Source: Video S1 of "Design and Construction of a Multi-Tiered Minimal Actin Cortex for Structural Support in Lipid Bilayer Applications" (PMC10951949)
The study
A cell-free system. The authors build layers of actin filaments on glass-supported lipid bilayers, joining biotinylated filaments to biotinylated lipids through avidin-family linker proteins, and test how linker type, salt and time affect assembly.

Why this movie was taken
It is part of the basic description of how single filaments meet the linker-coated bilayer. Filaments were pre-polymerised from purified rabbit skeletal actin (unlabelled, biotinylated and rhodamine-labelled monomers, 4:1:1) and stabilised with phalloidin. Red is rhodamine-actin. Imaging is probably TIRF, which excites only about 500 nm above the glass, so parts of a filament higher in solution are not seen. One panel, labelled "Filaments Binding and Bleaching"; rhodamine can photobleach under the laser. Linker and salt for this movie are not stated. Scale bar 10 µm. A drawn 60-second stopwatch starts at 0 and points to about 22 s in the last frame; whether it passes a full turn in between is unsure.

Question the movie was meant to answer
How do individual filaments behave at the bilayer surface over time?

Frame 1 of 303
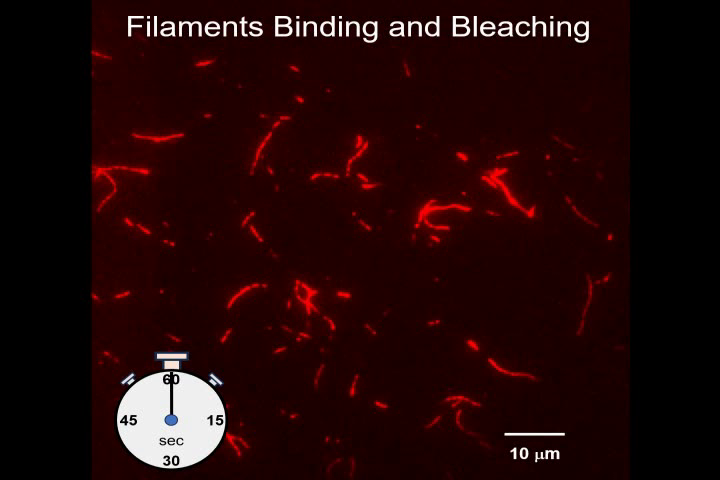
Actin filaments are settling onto a lipid bilayer in a minimal, cell-free imitation of the cortex that supports a cell membrane. Each filament carries biotin along its length, and avidin-family linkers on the bilayer's biotinylated lipids can catch it at many points. Each bond is very long-lived, so a filament that lands should first be held at one spot and then zip down, although its lipid anchors may still let it slide. No myosin or nucleator is listed, and phalloidin blocks most disassembly, so movement should come mainly from thermal motion and capture, and loss of rhodamine signal need not mean loss of actin. The movie tests how filaments arrive, stay or move, and fade.

Binding has apparently already begun: filaments from about 1 to 10 µm lie scattered in sharp focus, with most of the membrane still bare. Several are bent within a few micrometres, tight for phalloidin-actin, whose persistence length is known to be well over 10 µm; linkers probably pinned them while they were bent by thermal motion. A few meet in brighter, branched-looking clusters, either chance overlaps or filaments bridged by multivalent linker. Fainter segments may rise out of the thin illuminated layer. One frame cannot separate anchored filaments from passing ones.

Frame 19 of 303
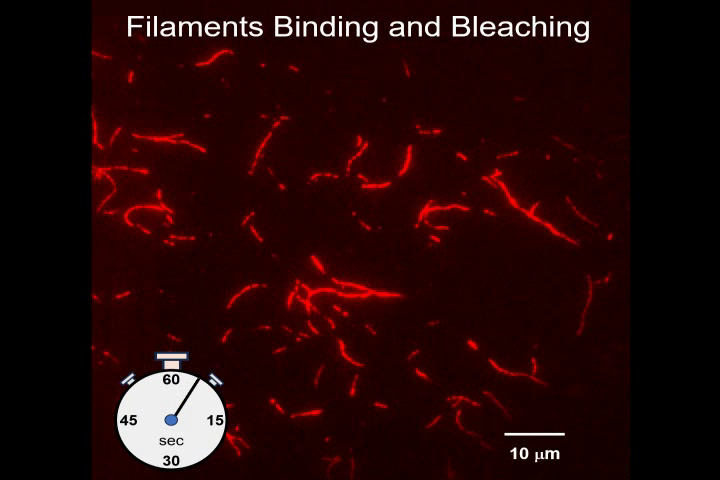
The membrane is catching filaments quickly and keeping nearly all of them: within about 6 s by the stopwatch, many new ones appear while most earlier ones hold their place and shape, with no obvious sliding. Several lengthen from one end, as expected if a filament touches down at one point and linkers then zip down the rest. Beside the central cluster, a stub about 2 µm long reaches roughly 10 µm, with a pause on the way. Growth by polymerisation at over 1 µm/s would need tens of micromolar free actin, which is unlikely here. Near the left edge, another filament is laid down as a tight hook, supporting the idea that linkers lock in thermal bends as capture proceeds.

Many early filaments are dimmer and more beaded than fresh arrivals, so bleaching has probably begun. Some faint filaments of the first frame have stayed fixed, so they are more likely bound and partly bleached than rising into solution.

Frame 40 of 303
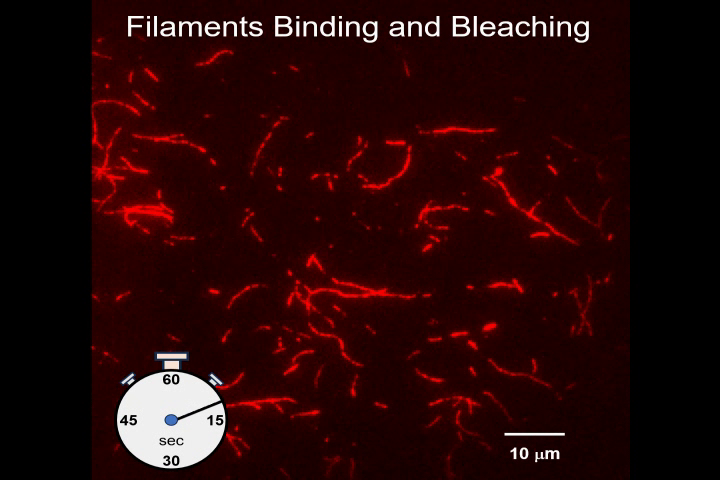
Linkers are now pinning filaments at separate points and then drawing down the slack between them, which refines the one-ended zippering described earlier. Above the central cluster, two separate segments join into one smooth semicircle about 2 s into the interval, and a gap in a filament below the cluster closes the same way. Probably each was one filament touching down at two sites, its middle arching above the illuminated layer. The missing 1.5 µm of the semicircle shows faintly in one frame, disappears, and about a second later comes down for good, so the arch seems to dip close to the membrane before linkers hold it.

Over these 6 s many more filaments arrive, some crossing or lying alongside earlier ones, and most stay put. One short filament right of centre is an exception: it flickers and is gone within about a second or so of landing. A similar one appears about 6 µm away just before the first is lost, and remains. The two overlap in time, so this was not one short rod hopping; they are separate filaments, or two contacts of one longer filament. Either way the first contact can fail before more bonds form.

Older filaments keep getting dimmer and more beaded, but their beads remain aligned, favouring bleaching over detachment, though light-induced severing of tethered actin is not excluded.

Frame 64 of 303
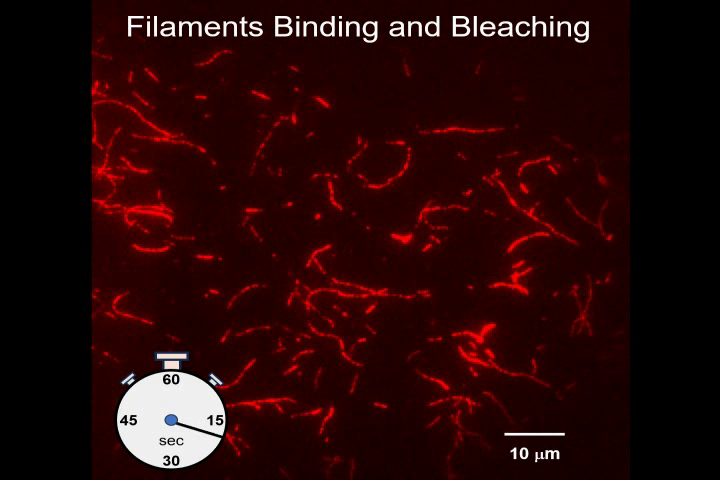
Filaments now seem to reach the bilayer as tangles as well as singly. Right of centre in the lower half, short separate segments appear within about 10 µm of each other, lengthen and merge within roughly 3 s into a bright, branched cluster. A halo suggests that some actin still lies above the focal plane. So many contacts so close in space and time favour one aggregate landing by several ends over independent arrivals. A second cluster then forms above it, next to a filament already bound. Chance crossings may account for some clusters, but this strengthens the idea of filaments bridged before landing, perhaps by free linker.

Single filaments continue to zip down, unevenly: one on the right stays a short stub for several seconds, then extends by about 5–6 µm into an arc within some 2 s, probably waiting until its free part swung within reach of linkers. The long arc at the left edge also extends until it meets an older filament.

The earlier semicircle keeps its shape while breaking into aligned beads, so bleaching continues without obvious detachment.

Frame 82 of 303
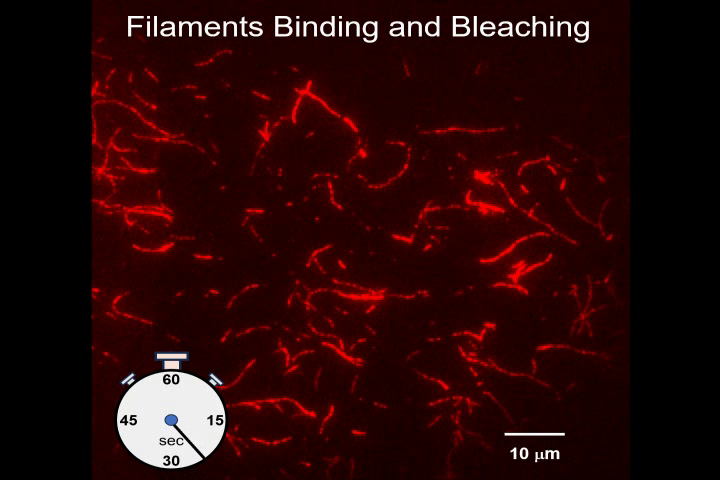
Linkers are still zipping filaments down, and as the membrane fills, more of the new filaments land on or beside bound actin, building local overlaps. Over about 5 s, two short stubs up and left of the semicircle lengthen separately. One runs about 10 µm toward the semicircle, mostly within the first 2 s; the free part shows faintly for a single frame about a second before it is caught, as if it dipped and rose again. The other stub grows up and crosses it. Their ends project past the crossing, so these are probably two independently captured filaments rather than a true branch.

On the right, two compact bright clusters form in turn beside a bound filament, and a bright strand settles along the older central bundle within about a second. Free linker may bridge some of these contacts, but simple overlap could look the same. The arc on the right extends with the opposite curvature, so a thermal S-bend seems to have been pinned.

The lower-right tangle dims sharply but leaves thin, fixed strands. Bleaching probably explains much of this, though loosely attached actin could also have left. Older filaments stay in place.

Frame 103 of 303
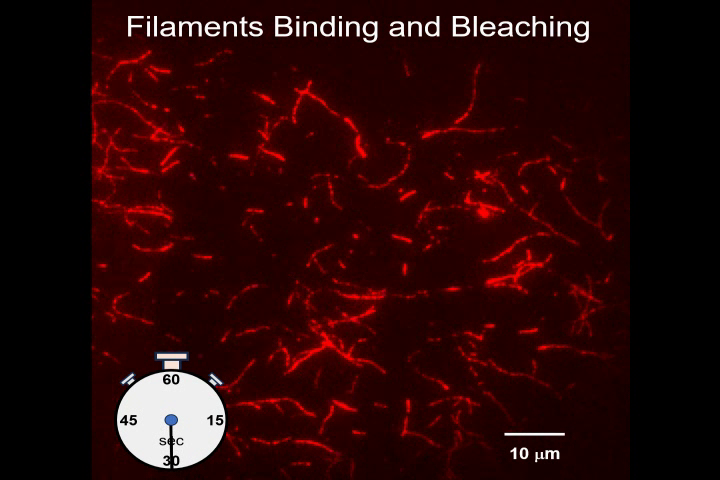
Filaments keep arriving over these roughly 6 s, and much of the new actin lands on or beside bound filaments. On a membrane this full, random landing would give nearly as many contacts, so this is no strong sign that filaments attract each other. Below the central bundle, one segment joins an older filament within about 2 s, then side arms appear and the lower end extends past it. Such near-simultaneous contacts again suggest a small tangle settling, though separate filaments could do the same.

At upper right, a stub waits beside the older straight filament for more than a second, then its outer end is laid down in a smooth curve for roughly 10 µm over about 2 s. At nearly the same moment new actin brightens the far left end of the older filament. The stretch between that spot and the stub does not brighten, so this is probably a separate filament landing, or another contact of the same one, rather than one filament zipping both ways.

Several rods 1–3 µm long behave differently. One right of centre stays fixed and short for about 6 s, so it is probably a short filament already bound along its length. Older filaments hold position while becoming fainter and more beaded, consistent with continued bleaching.

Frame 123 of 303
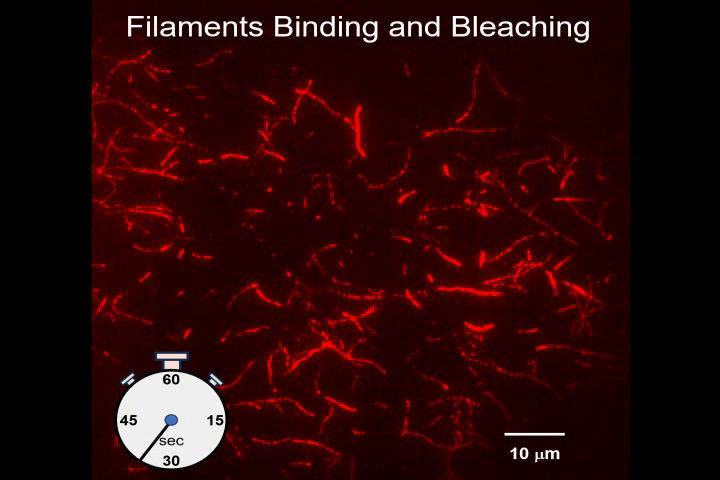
Linkers are still drawing down filaments that were at first held by only a short contact, and this interval shows how uneven that process is. Below the right-hand tangle, a rod about 3 µm long gains only a micrometre or so in some 2 s, at its left end, while its right end flicks out by about 2 µm for a single frame and withdraws. Then roughly 4 µm is laid down toward the right within about half a second, and another 3–4 µm follows in smaller steps over some 3 s. Probably the free part swings in and out of the illuminated layer until linkers hold it, and is caught in bursts. Being short for several seconds is therefore weak evidence that a filament really is short, which softens my earlier reading of the rods. Nearby, a newly landed stub extends from one end to about 4–5 µm.

At upper centre, a bright filament extends past the end of an older, dimmer one, making a Y that is probably an overlap, not a branch.

The right-hand tangle and the haloed cluster dim while their strands stay in place, so bleaching continues beside fresh binding.

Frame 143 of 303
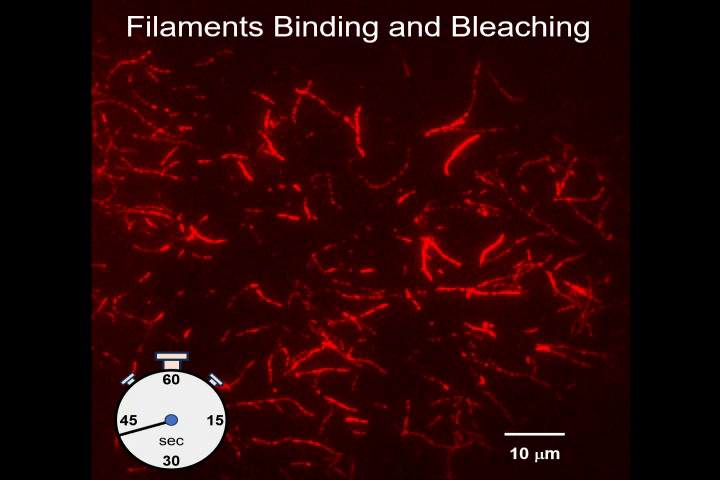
Linkers are still catching the free parts of part-bound filaments, now mostly in steps. Just right of centre at upper level, a rod of about 2 µm keeps its lower end fixed while its upper end lengthens, pauses briefly, then lengthens again, reaching about 8 µm within roughly 5–6 s. It is probably the rod I called a short filament at frame 103, and that reading now looks wrong. Below it, a stub beside the S-bent filament does most of its extending in a second or so, then stops at about 6 µm, so it is probably fully bound.

Nearby, a new stub zips upward while an older rod extends toward it, and they meet in an inverted V. The bright apex is probably an overlap, perhaps linker-bridged, rather than a true branch. At left, a branched-looking cluster appears beside older filaments within about a second, again suggesting a tangle.

The tall, bright filament at upper centre thins and dims in place, and the semicircle's beads stay aligned, so bleaching continues without visible release.

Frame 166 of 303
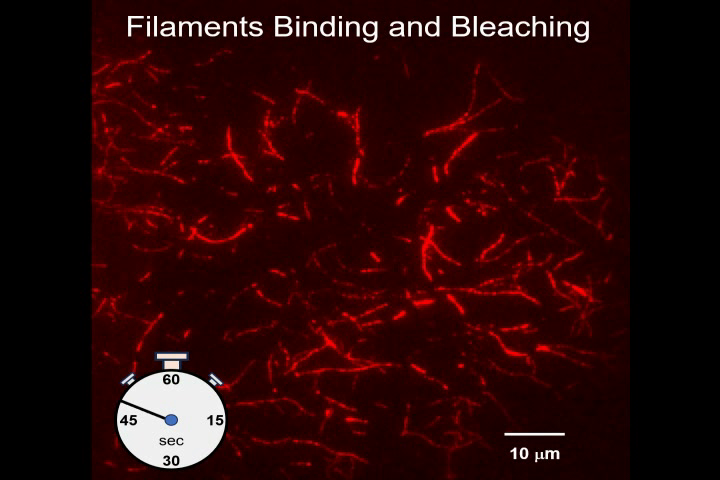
Linkers are drawing down more of the part-bound filaments over these roughly 6 s, and one result settles an earlier doubt. The left arm of the inverted V extends about 2–3 µm past the apex, making a crossing, so the V was two overlapping filaments, not a branch.

The binding remains stepwise. In the small cluster at lower right, one strand reaches downward, pauses, then extends again until it nears an older filament. At left, the cluster's bright arm lengthens into an arc several micrometres longer, and near it another filament gains roughly 5 µm within a second or so, crossing older actin.

Late in the interval several bright rods of 2–4 µm land around the centre. Two are nearly in line, so they may be two contacts of one filament still arching between them; a later join would support that.

The semicircle is now reduced to a few beads still on its original curve, and its neighbours also fade in place. Bleaching is therefore erasing older filaments from view, so visible actin increasingly under-reports bound actin.

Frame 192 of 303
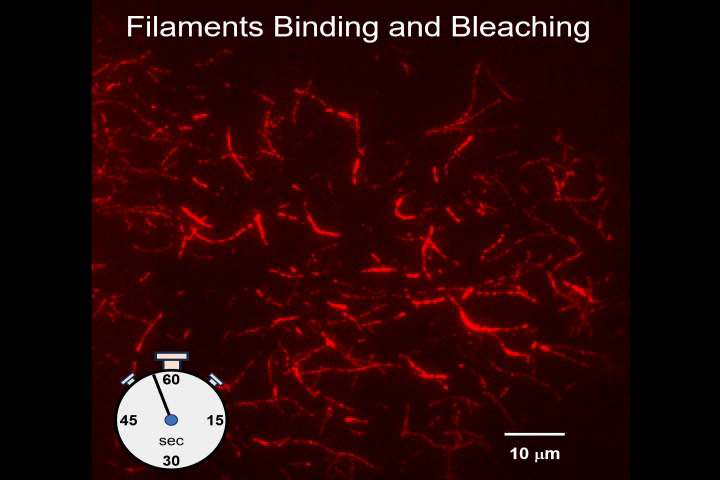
Linkers are still laying filaments down, and a bend now appears to be set by two held parts with the slack between them caught last. Right of centre in the lower half, a rod of about 3 µm extends down until it reaches an older strand lying sideways there, and fresh actin then brightens along that strand, so the two make an L. For about 4 s the corner comes and goes, bright in some frames and missing in others, before it stays. Probably the filament was held on the rod side and along the strand while its corner still fluctuated, though two overlapping filaments could draw the same shape. The corner later thickens and brightens, against the trend of bleaching, so a raised part came down or more actin landed along it.

Near the centre, a short contact becomes a tight hook within about a second, then keeps its shape, probably pinning a thermally bent end. Left of centre, another filament advances more gradually over about 4–5 s, then turns, reaching roughly 8 µm.

The two in-line rods I flagged have not joined: the right one lengthens away from its partner, so this gives no support for a shared filament.

A fresh bright rod settles along an older, faint one below the centre, possibly bridged by linker. The central crossing thins and beads in place, so bleaching continues.

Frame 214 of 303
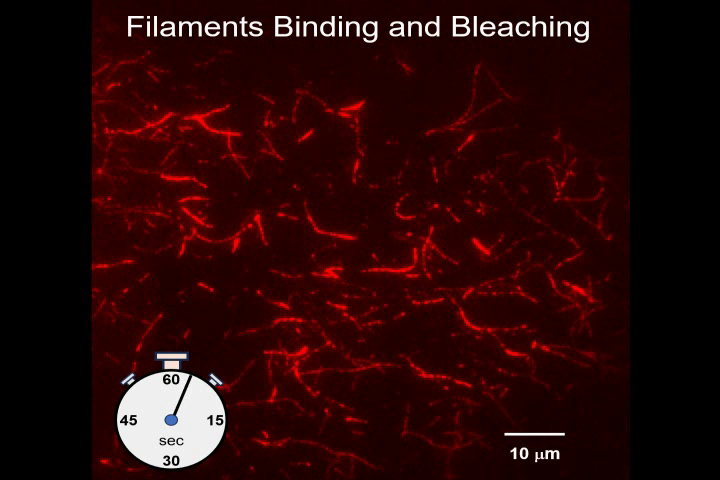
Linkers are still catching and flattening filaments, and the stopwatch has now passed a full turn, so binding sites remain available after a minute. At upper left, a short contact spreads into a branched strand. Between about 60 and 61 s it lays one arm toward an older filament, which the arm then crosses and slightly overshoots. That makes the junction an overlap, though the strand's own fork may be two filaments landing together.

Near the centre, the bright rod lying along older actin lengthens and gains an almost right-angled upturn within about a second. A pinned thermal bend could do this, but so sharp a corner may instead be a second filament landing at its tip. The bent filament left of centre advances more slowly, adding about 3 µm.

The L-shaped filament's thick bend thins and dims on the same curve, and the small hook breaks into beads without opening. Bleaching fits both, though loosely attached actin may also have left the thick bend.

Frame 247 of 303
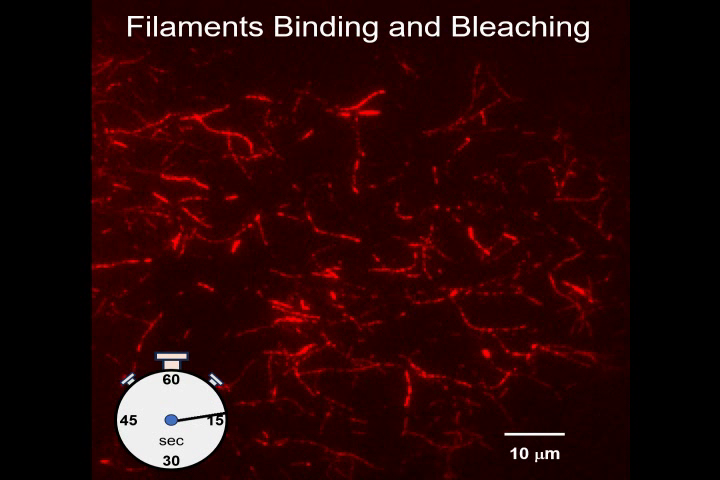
Linkers are still capturing and flattening filaments, now about 10 s further on. At upper left, the arm that had crossed an older filament adds about 3–4 µm within some 2 s, curving sharply downward, then holds that shape. This strengthens the overlap reading and suggests another pinned thermal bend. Below centre, a rod of about 2 µm lengthens in two steps separated by a pause, over some 5–6 s, into a filament of about 7 µm linking two older ones.

Left of centre in the lower half, several short, nearly parallel rods land one after another over about 3–4 s and stay separate. They may be a loose bundle touching down, though residual flow could also align independent filaments.

At upper centre, a filament beside the bright one is held only by a short contact near its base. Its free part shows for a frame or two at a time, pointing in slightly different directions, and is then lost from view again, several times in about 10 s. This is the clearest view of a part-held filament still moving: its free end repeatedly enters the illuminated layer without being fixed there.

The L-shaped filament and small hook fade in place, consistent with continued bleaching, while fresh arrivals renew part of the visible actin.

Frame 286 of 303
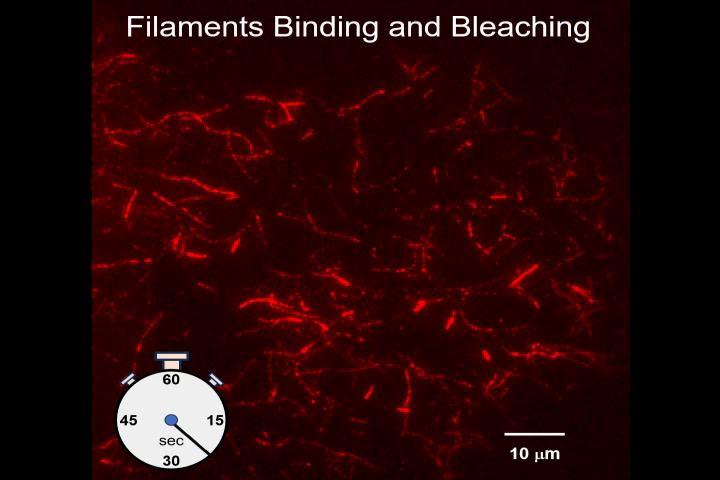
Capture continues, but bleaching and loss now outweigh it: although new filaments still land, less actin is visible than in the previous interval. At upper centre, the free end that had been flicking in and out of view brightens once more at its base within the first second, and then does not reappear, while the short held base and the bright neighbour stay and dim. The free part may have broken off, been released, or simply stayed above the illuminated layer; its disappearance alone cannot tell these apart. Bleaching of that part is less likely, since it was bright a frame or two earlier.

Left of centre in the lower half, the parallel rods stay separate for a few seconds; then a bright arc appears at their left within about 1–2 s and some rods become longer, overlapping strands. This supports a loose bundle settling by several contacts, though new arrivals could contribute.

At upper left, a filament quickly extends to a nearby short rod, either overlapping it or revealing a second contact of the same filament. Just above, a new rod gains a sharp corner, then another arm, probably from overlapping filaments.

The L-shaped filament fades into beads in place, consistent with bleaching. The stopwatch stops shortly before the end of this interval, so its last seconds of playback carry no new behaviour.

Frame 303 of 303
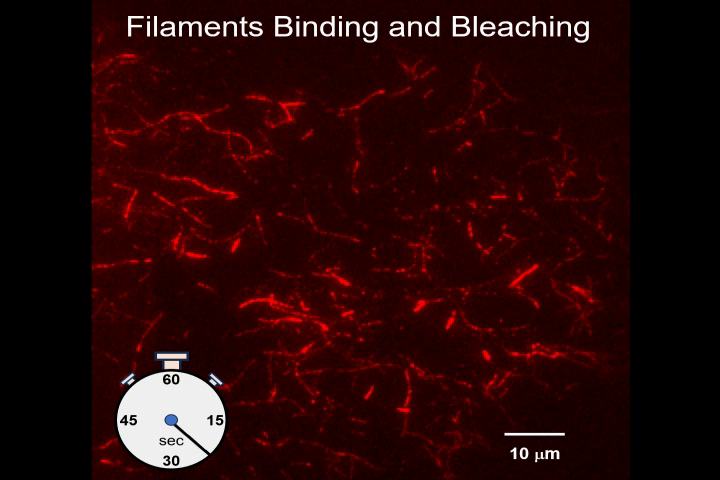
No new filament behaviour can be read from this interval: every filament keeps its shape, position and brightness, and the stopwatch hand does not advance from about 22 s (roughly 82 s in total). The movie is almost certainly holding its last image, so the stillness is not evidence that linkers are saturated, or that binding or bleaching has stopped.

The held image fits the picture built so far. Bright, continuous rods and arcs, such as the overlapping strands left of centre in the lower half, are mostly recent arrivals, while faint beaded lines mark older filaments, probably still bound but bleached. Linkers have therefore built a patchy, overlapping layer with bare membrane remaining. Whether the short rods are fully bound, or still have free parts above the illuminated layer, stays unresolved.

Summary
Thermal motion brings phalloidin-stabilised actin filaments to the bilayer, where biotin–avidin linkers probably hold them at one or a few points and then draw down the rest. At 0 s, scattered filaments are already bound and most of the membrane is bare. By about 18 s many more have arrived, and separate segments have joined into a smooth semicircle, probably one filament caught at two sites. Through about 43 s, short contacts extend by several micrometres in seconds, often in steps with pauses, and new filaments lie across or beside bound actin, little more often than random landing on a filling membrane would give. Some arrive as apparent tangles. Free parts can flick into view and out again before they are caught. Capture continues past 60 s, so binding sites remain, although fresh brightening events become about a third rarer. Most filaments keep their place and bends; a few short contacts or free ends are lost abruptly. Older filaments meanwhile fade into aligned beads, consistent with rhodamine bleaching; the semicircle loses half its signal in roughly 16 s. Visible actin therefore peaks around 30–42 s and then declines, although landing goes on. At about 82 s the membrane carries a patchy, overlapping layer of bright recent arrivals and faint older filaments. The final stillness is a held image, not an end to assembly.

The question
Partly answered. Individual filaments land, extend from initial contacts, become fixed, then bleach in place; sliding is not obvious and clear release is rare. Frames 19–40 and 123–166 show extension and joining best. The semicircle shows fading without movement from frame 64 to 166. Frames 33–37 show the clearest failed landing. Frames 214–249 show a part-held filament whose free end repeatedly appears and disappears, and finally stays out of view. Binding strength, linker number and the height of free parts are not measured. Without a no-linker control, the movie cannot prove that linkers cause the capture, and bleaching hides how much old actin remains.

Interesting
First, filaments keep tight bends, such as the small hook first complete in the interval ending at frame 192. Linkers may trap thermal bends and store elastic energy, although sharp corners could be overlaps or breaks; the L-shape at frame 214 lies partly on an older strand and is weak evidence. Confidence is moderate; measure curvature against linker density, using sparse two-colour filaments to exclude overlaps.

Second, filaments often lie down in steps, with pauses of seconds, and free parts can be seen for a single frame before final capture. Coming into the illuminated layer is therefore not enough, though that layer is far deeper than a linker's reach. Bonds may form slowly, or linkers may be locally sparse. Confidence is high for the pauses and flicks, low for the cause. Image labelled linkers alongside actin, and use deeper illumination to see raised parts.

Third, fading filaments become beaded. Uneven labelling could produce this: filaments stained with too little rhodamine phalloidin are known to look mottled because the dye is bound unevenly (PMC12305204), and here only about one monomer in six carries rhodamine. But light may also sever tethered actin. Confidence is high for beading, low for severing. Vary the laser dose, add oxygen scavenger, and restain with a second-colour actin probe that does not need free phalloidin sites; continuous restaining would argue against severing.

